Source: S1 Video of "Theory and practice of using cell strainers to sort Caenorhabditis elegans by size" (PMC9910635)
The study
The authors test whether commercial cell strainers (small plastic cups with a nylon mesh bottom) can sort mixed-stage C. elegans by size. They wash worms (wild-type reference strain N2) off culture plates, pre-filter them to remove debris and most L1 and L2 larvae, pass them through strainers of different mesh sizes, and compare worm lengths before and after with sieving theory.

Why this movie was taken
To inspect the mesh directly after use. Worms were filtered once on a 40 µm strainer in retention mode (worms are collected from the top of the mesh), the strainer was back flushed in the usual way to recover them, then submerged in M9 buffer and viewed under a stereomicroscope. Single colour view through the round field of the microscope; no fluorescent marker. The regular grid is the mesh, with nominal 40 µm openings. Red and blue arrows were added by the authors to point out individual worms. No scale bar or clock is printed in the frames supplied; frame interval not stated.

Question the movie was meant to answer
What do worms seen at the mesh after flushing do, and how, if at all, do they interact with it?

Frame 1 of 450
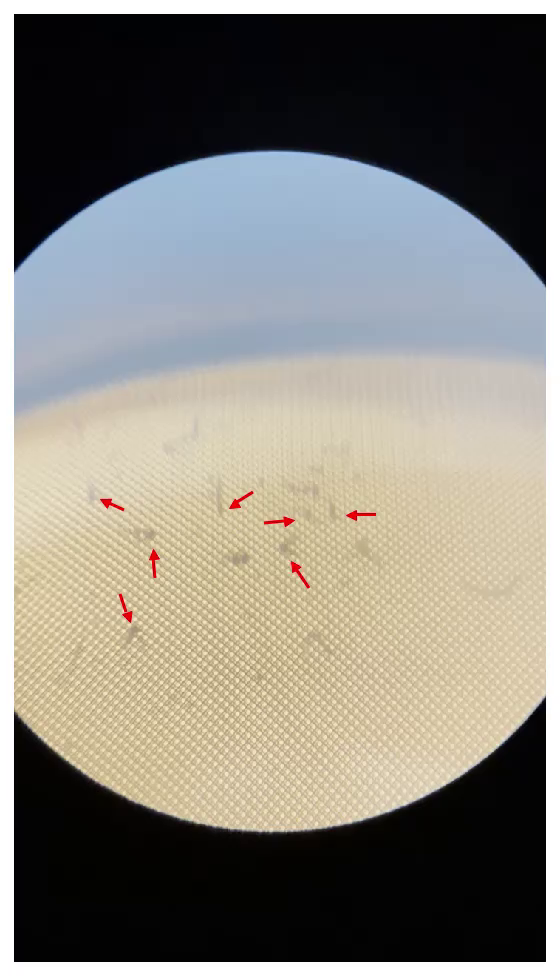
The system is a group of living *C. elegans* left at a nylon mesh after size sorting. Each worm is a slender, pressurised tube in a flexible cuticle, and it swims in liquid when its dorsal and ventral body-wall muscles contract alternately and send bends along the body. Since a worm can thread through a pore end-on, body width should limit passage through a 40 µm opening more than length does. From other work, young larvae are narrower than this and gravid adults wider, with late larvae near the limit. Sieving theory treats particles as passive, but worms can bend, push and turn. The movie asks whether those left after back flushing are loose, wedged in pores or actively threading through.

At the start, flushing has not cleared the mesh: a cluster of dark bodies remains, seven of them arrowed. Some are straight or curved and span several openings, while others look short and compact, either bent, foreshortened or partly through a pore. A fainter, blurred curved body to one side probably lies off the mesh plane, perhaps free in the buffer. One still cannot show who is alive, moving or anchored. The test is whether a body swims away or keeps bending about one fixed point.

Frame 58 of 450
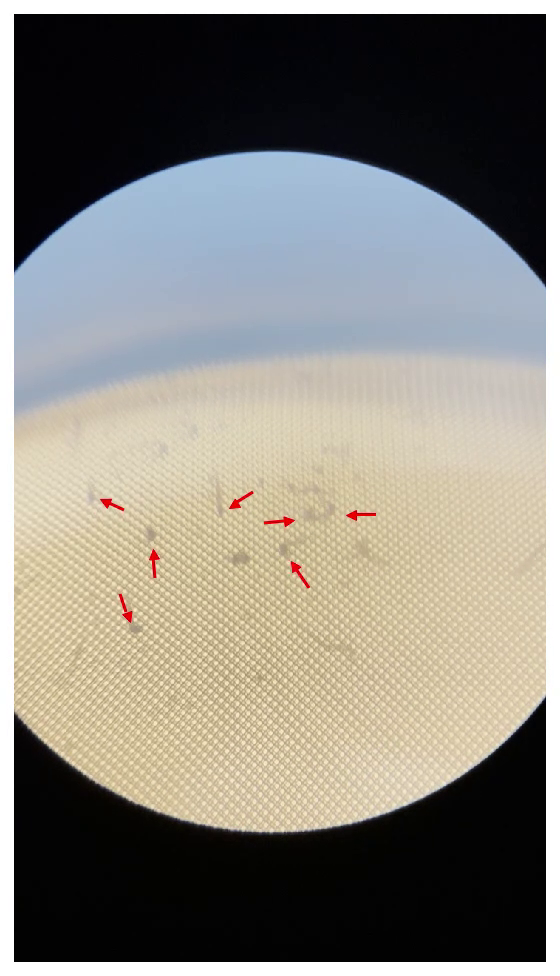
Several of the remaining worms are alive and held by the mesh: they keep bending, but each stays at one site. The clearest is the lowest arrowed worm, whose dark end stays at the same opening while the rest of its body sweeps from one side to another, extends, then shortens to a compact spot. The shortening is probably foreshortening as the free part tilts out of the mesh plane. Other arrowed worms also change shape in place. Alternating muscle contraction that would drive swimming therefore becomes pivoting, probably because a tapered end entered a pore and the wider body behind it jammed. Which end is held cannot be seen.

The faint worm to one side bends while shifting steadily toward the edge of the field, supporting the earlier guess that it is free. Another blurred worm below the cluster flexes between curved and straight with little net travel, so bending alone does not prove trapping. The dark, unarrowed pair of spots barely moves and could be a tightly held worm or an inactive one. No worm is seen to pass through the mesh.

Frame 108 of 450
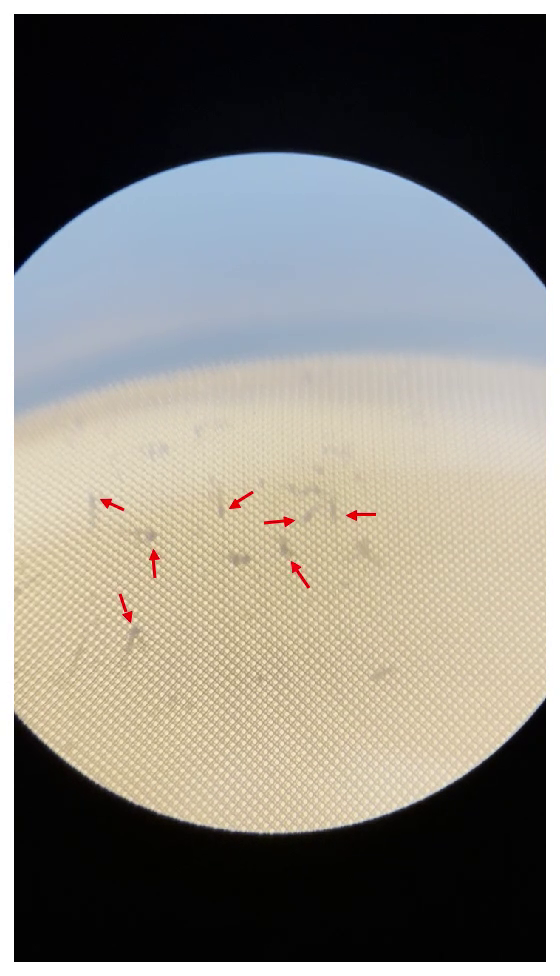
The arrowed worms keep spending muscle work without gaining distance, which strengthens the case that the mesh holds them. The lowest one alternates repeatedly between extended and compact while its dark end stays at the same opening, about once every dozen frames, and the one at the right of the cluster goes from curved to nearly straight without leaving its site. Swimming bends push mostly sideways against the fluid, so they probably swing the free part of the body but give too little pull along its axis to free a jammed segment. Anchoring by contact with a fibre or a neighbour is less likely but not excluded.

The blurred worm below the cluster is the contrast: it travels most of a body length in the first twenty or so frames, coiling into a loop as it goes. That replaces the earlier impression of little net travel and indicates that it is free. It then stops advancing and turns in place, opening into an S, bending into a U, closing into a tight ring and ending compact. Its bends are slower and deeper than those of the caught worms, so this is probably a turning or coiling manoeuvre close to the mesh. The faint worm at the side has left view. No arrowed worm escapes or passes through.

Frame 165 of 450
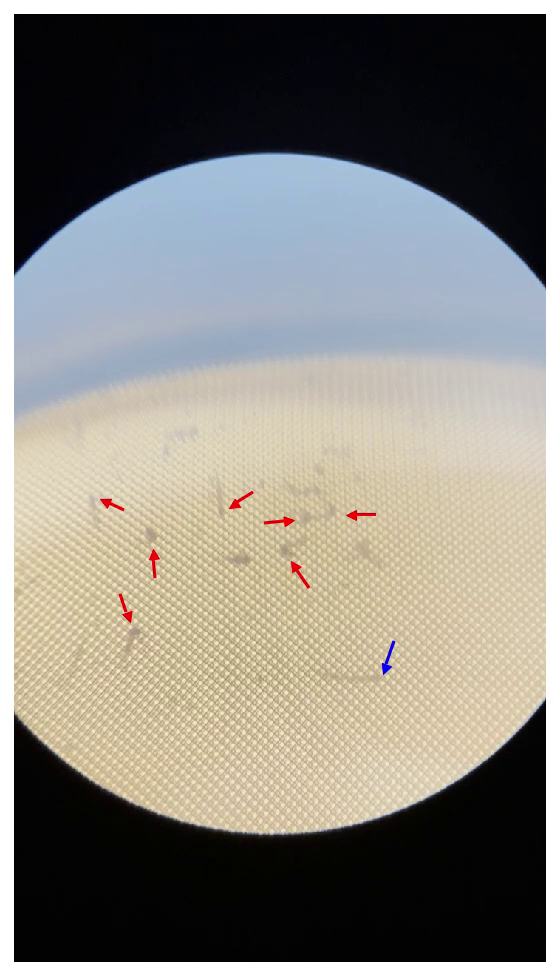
A worm that was free has probably just become caught, with no filtering or flushing stroke to push it in. The swimmer below the cluster fixes one end at the start of this interval, at the spot now marked by the blue arrow. Its body then swings to one side, across to the other, back, and across again, ending long and nearly straight. This matches the pivoting of the arrowed worms in the cluster, but each swing is slow, taking ten to twenty frames.

The likely cause is the worm's own movement: coiling and swimming against the mesh pushed a narrow head or tail into an opening, and continued thrust wedged it. Its fainter, thinner look may mean that much of it lies off the mesh plane, so which side of the mesh the free part is on stays unclear. Snagging on a fibre is also possible.

The arrowed cluster worms stay at their sites, but one interrupts its rhythm. The lowest one stops extending and stays short and compact for about thirty frames, then reaches out again from the same opening. In other work, *C. elegans* in liquid alternates swimming with rest (PMC2834598), so this is probably a pause in the motor programme, although a temporary change in how the body is held is possible. Some of the cluster worms may also have lodged after flushing.

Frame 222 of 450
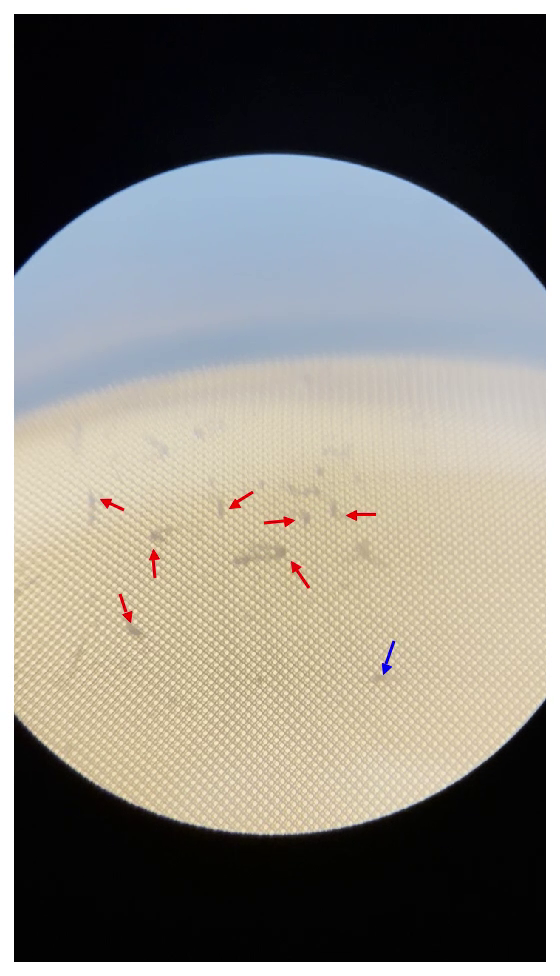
The worm at the blue arrow now looks firmly held by the mesh. One end stays at the same spot while its free body swings to one side, then the other, several times over, and finishes as a faint compact spot, probably because it tilts out of the mesh plane. Its cycles also quicken, from about twenty-five frames to about seventeen, so being held has not suppressed its motor rhythm. Repeated swings without release make a brief pause in swimming unlikely and fit a wedged head or tail, although snagging on a fibre remains possible.

The dark unarrowed body I called nearly motionless does change: it goes from compact to extended toward its arrowed neighbour, so it is probably a living, held worm. At times the two join into an arch or bar, so part of this motion could be the neighbour's free end sweeping across it.

The lowest arrowed worm still cycles between extended and compact at its opening. Body-wall muscle activity thus persists, but no arrowed worm pulls free or passes through, suggesting that bending alone does not readily undo entrapment.

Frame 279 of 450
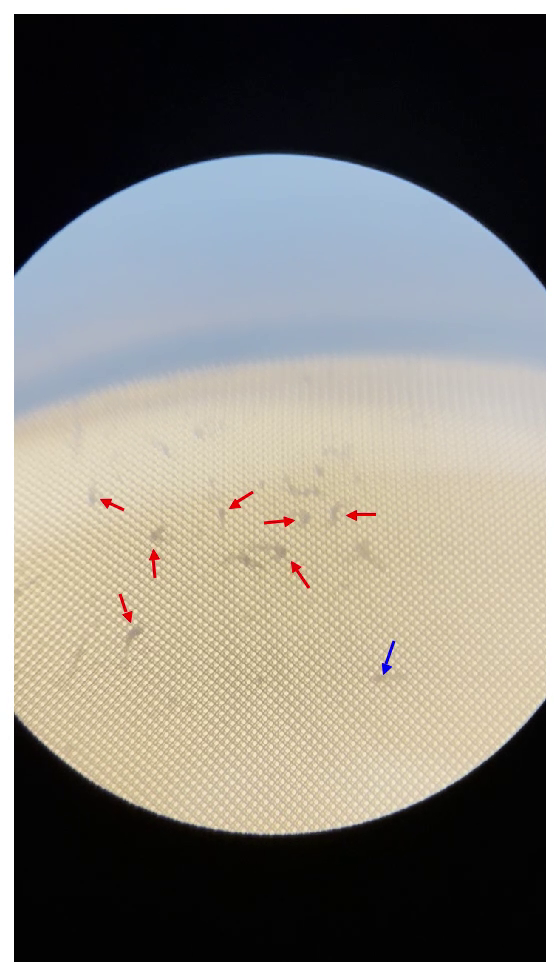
The dorsal and ventral body-wall muscles still drive alternating bends in the caught worms, but the mesh turns them into swings about a fixed point. The worm at the blue arrow reaches out to one side, then the opposite side, and repeats this about every fifteen frames before ending compact, with its hinge unmoved. The upper central arrowed worm likewise crosses from one side of its site to the other and back about four times. Because nearly the whole visible body swings over, the grip is probably near one end, leaving most of the muscle free to bend but unable to pull the jammed part out.

The close pair now separates clearly into two bodies with a gap between them. The unarrowed one changes angle and length while apart, then both extend and meet again as an arch. This resolves the earlier doubt: it is a living, held worm, not just its neighbour's free end.

None of the arrowed worms leaves its site, so continued activity has not freed them.

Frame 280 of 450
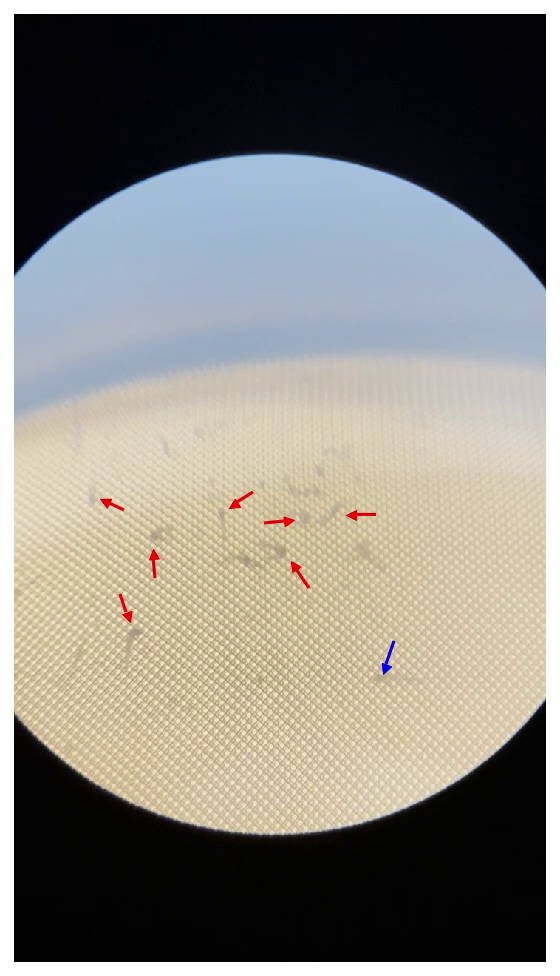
The caught worms change only posture over this single-frame step, and none is released, newly caught or seen to pass through the mesh. The upper central arrowed worm goes from a short spot to a thin body stretched away from its site. The worm at the right of the cluster lengthens obliquely, while the lowest one keeps its dark end at the same opening. The worm at the blue arrow remains a faint compact spot.

These bodies change by different amounts and in different directions while the mesh stays still, so a shared flow or jolt to the dish is an unlikely cause. Each worm is probably at its own point in a bending cycle, driven by its own motor circuit and body-wall muscles. One step cannot show whether any grip is loosening, so the earlier reading of active but ineffective bending stands.

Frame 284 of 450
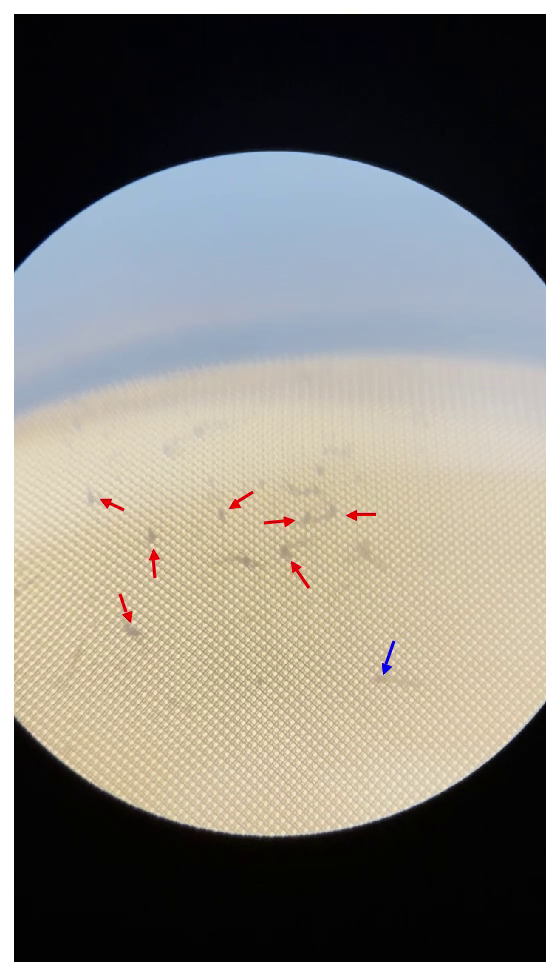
The held worms are still running out-of-phase bending cycles, and a large part of one stroke fits into these four frames. The upper central arrowed worm keeps its thin body stretched away from its site at first, then shortens abruptly to a compact spot. The lowest arrowed worm loses most of its trailing length while its dark end stays put, and the worm above it goes from hooked to compact. At the blue arrow a faint body instead reaches out sideways from the fixed spot.

The close pair starts as a joined arch and ends with a gap between the two bodies, as seen before. Their contact is therefore transient, so they are probably not hooked together, and each keeps its own hold on the mesh.

Shortening this fast is probably foreshortening as the free part swings out of the mesh plane: a worm's pressurised body and cuticle allow little change in true length. No arrowed worm slips free or passes through.

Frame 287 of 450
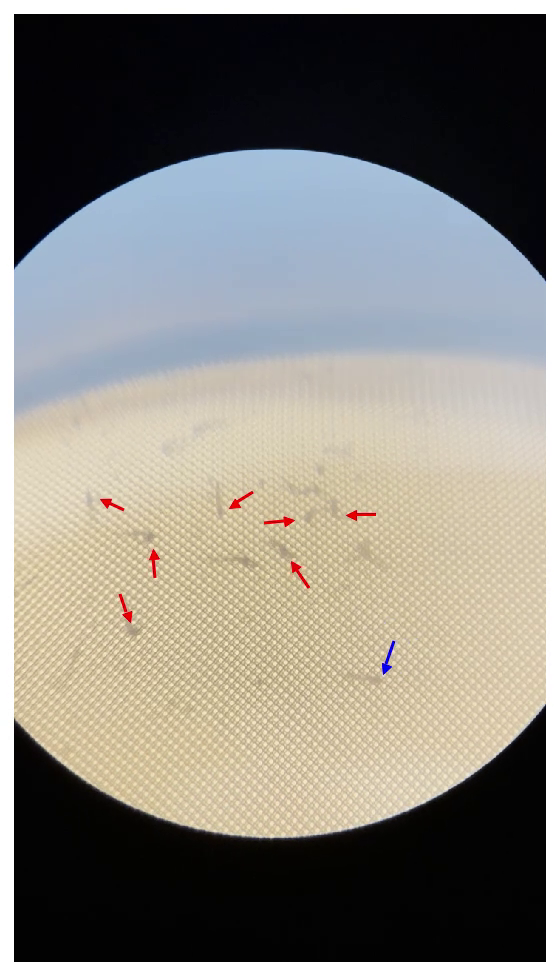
The worm at the blue arrow completes a side-to-side swing about its hinge, which shows how its compact phases arise. Its free body reaches out to one side, nearly disappears into a spot at the hinge, then reaches out to the opposite side. The compact spot is thus a mid-swing posture, supporting foreshortening as the body tilts out of the mesh plane, rather than true shortening or withdrawal into the pore. Its body-wall muscles probably still alternate dorsal and ventral contraction much as in free swimming.

Other caught worms cross their own sites in the same way. The upper central arrowed worm re-extends from its compact spot on the side opposite its last reach, and the worm above the lowest one forms a new hook on the other side of its site. Both have therefore passed into the next half of their bending cycles. They swing along different directions, so a single push from the fluid is an unlikely cause. In the close pair, the arrowed body lengthens obliquely toward its neighbour's side while a gap remains, consistent with separate holds. The lowest worm stays compact at its opening. No arrowed worm comes free or passes through.

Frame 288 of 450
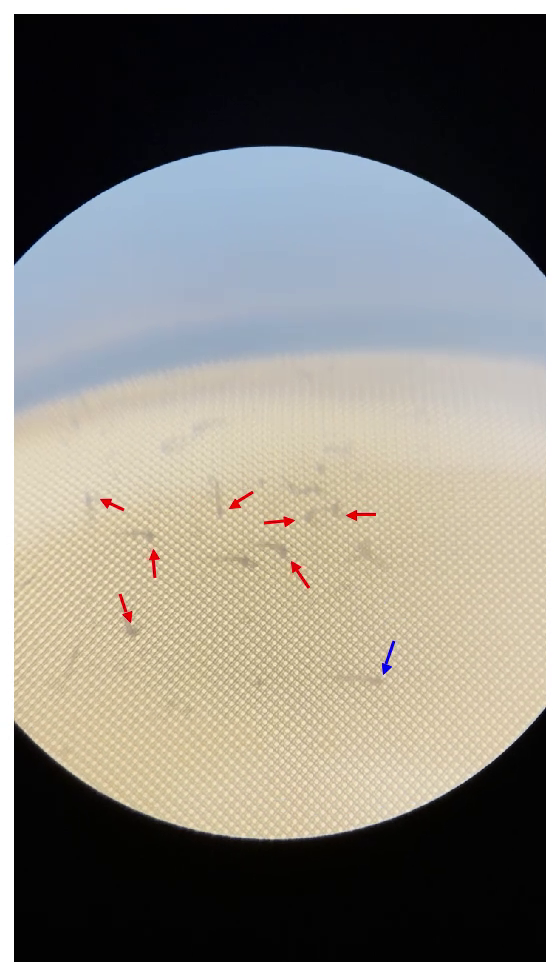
The worm at the blue arrow is finishing the outward half of its stroke. Its free body, already on the new side of the hinge, now reaches farther and lies as a long, thin, nearly straight line while the hinge stays put. The worm probably cannot have grown longer in one frame, so this fits a body tilting back toward the mesh plane, as its fading to a spot mid-swing suggested.

In the close pair, the arrowed worm changes most: its oblique free part becomes a hook bent toward its neighbour, narrowing the gap, while its held end keeps its place. The neighbour barely changes, so this approach comes from the arrowed worm's own bending, probably body-wall muscle shortening on one side, and not from a pull between them.

The lowest worm stays compact at its opening. No arrowed worm is freed or passes through, so the mesh grip still outlasts each stroke.

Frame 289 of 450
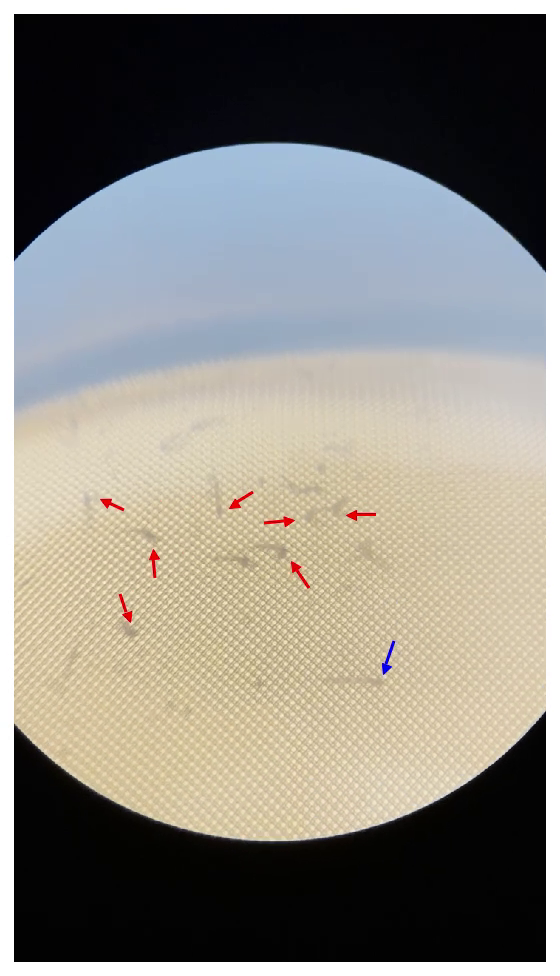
The caught worms stay held, and this single frame adds only a small part of their bending cycles. The worm at the blue arrow reaches slightly farther as a thin, nearly straight line from its unchanged hinge, so its outward stroke has slowed or is close to its limit. That fits a free body now lying nearly parallel to the mesh, just before the body-wall muscles would have to reverse the bend; the reversal itself is not yet seen.

The worm above the lowest one draws its hook in a little, while the close pair keeps its shapes and the gap between them, so the arrowed worm's approach in the last frame has not become contact. The lowest worm remains compact at its opening. The whole view shifts slightly, so tiny common displacements are not evidence of slipping. No arrowed worm is released or passes through the mesh.

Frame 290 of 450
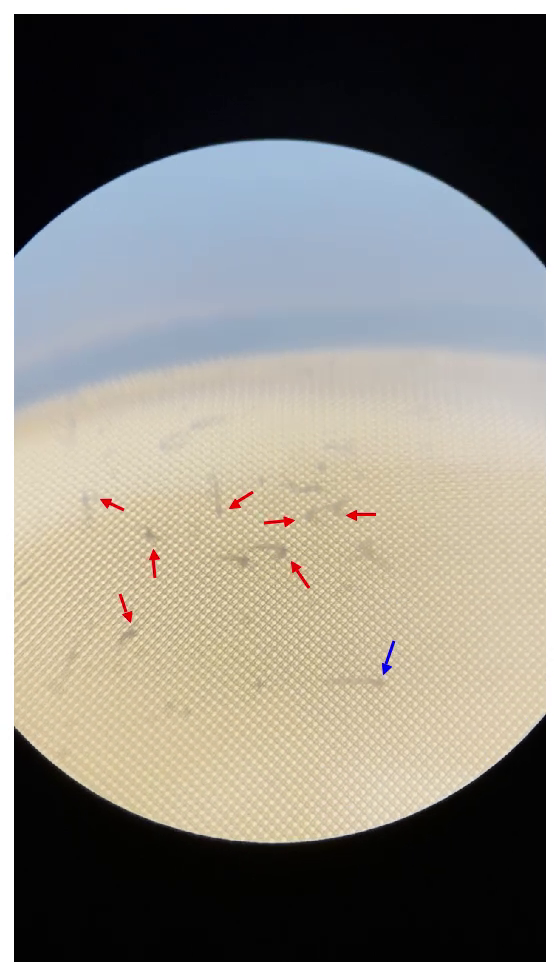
The caught worms remain held, and the clearest change is in the worm above the lowest one. Its hook, already drawing in during the previous frame, collapses to a compact spot at its site. It made a similar hooked-to-compact change a few frames ago, but from the opposite side, so it has probably reached the mid-swing of its return stroke, with its free body tilting out of the mesh plane. A worm sliding into the pore would also look shorter, but it came out of the last compact spot as a hook on the other side, which makes that less likely.

The worm at the blue arrow keeps its long, thin, nearly straight posture from the same hinge. This supports the idea that its stroke is near its limit, with no reversal yet. The lowest worm may be starting to extend again, but the change is too slight to be sure. The whole view shifts slightly, so small shared displacements do not mean slipping. No arrowed worm comes free or passes through.

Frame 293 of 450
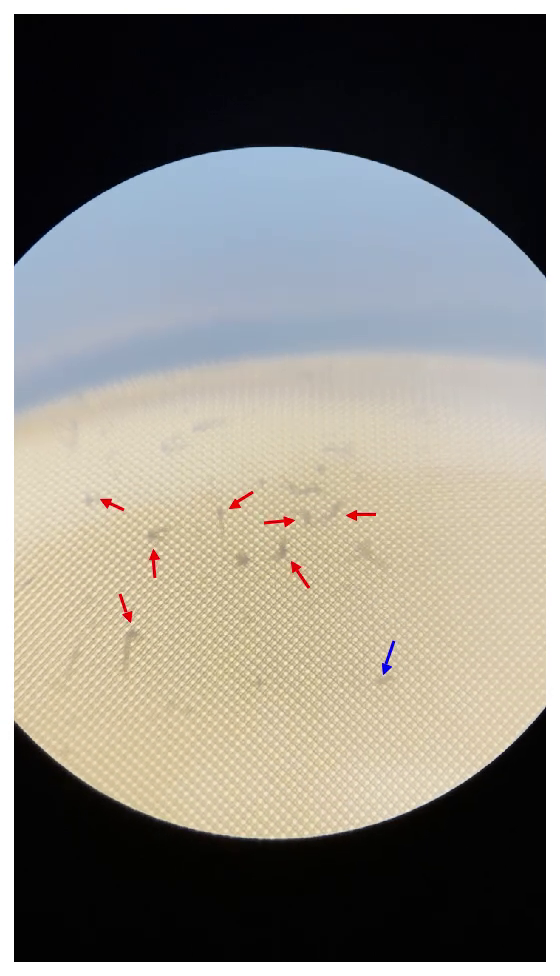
The worm at the blue arrow has begun the reversal expected at the end of its last stroke: its long, straight free body shortens frame by frame to a faint spot at the unchanged hinge. Opposing body-wall muscles have probably taken over, swinging the body back out of the mesh plane. Whether it crosses to the other side is not yet seen.

The lowest arrowed worm does the opposite, extending steadily from compact to a long trailing body while its dark end stays at the same opening. That confirms the extension that was only suspected before. The worm above it opens from its compact spot toward the side opposite its last hook, as a return swing would, which further weakens the idea that it slid into the pore. The upper central arrowed worm loses its reach on one side of its site, and a thin body appears on the other.

Both members of the close pair become compact and separate further, so the earlier approach ends without contact. These opposite, simultaneous changes fit independent bending cycles, not the slight common shift of the view. No arrowed worm is released or passes through.

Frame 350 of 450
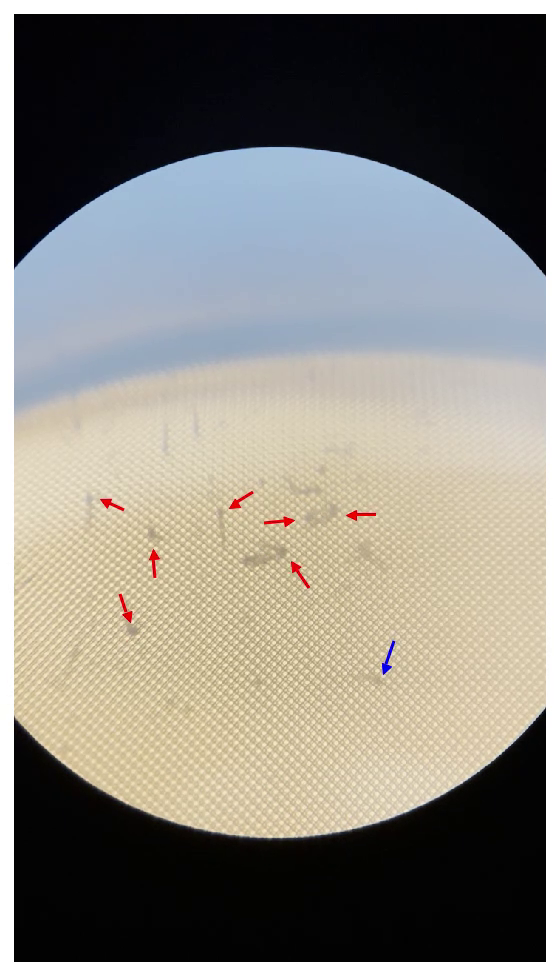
The held worms keep cycling, and the mesh grip outlasts about four more full cycles. The worm at the blue arrow reaches to one side of its hinge, then the other, fading to a spot between reaches, with about fourteen to fifteen frames per cycle. This confirms that its alternating bends carry the free body across the hinge, as expected from continued dorsal and ventral muscle activity. The lowest worm is faster: it shortens to its dark end and re-extends four times, about every twelve frames, and ends compact at the same opening. Because the two periods differ, the worms slip in and out of phase, as separate motor circuits would and a shared driving flow would not. The close pair meets as an arch, separates and meets again, so their contact remains transient.

Two blurred, unarrowed worms beyond the cluster turn from lying across the mesh to parallel upright lines near their original sites. They are probably also alive and held, so the arrows may undercount entrapment. Their alignment could reflect a shared flow, but bodies standing out from mesh viewed obliquely could look the same. No arrowed worm is freed or passes through.

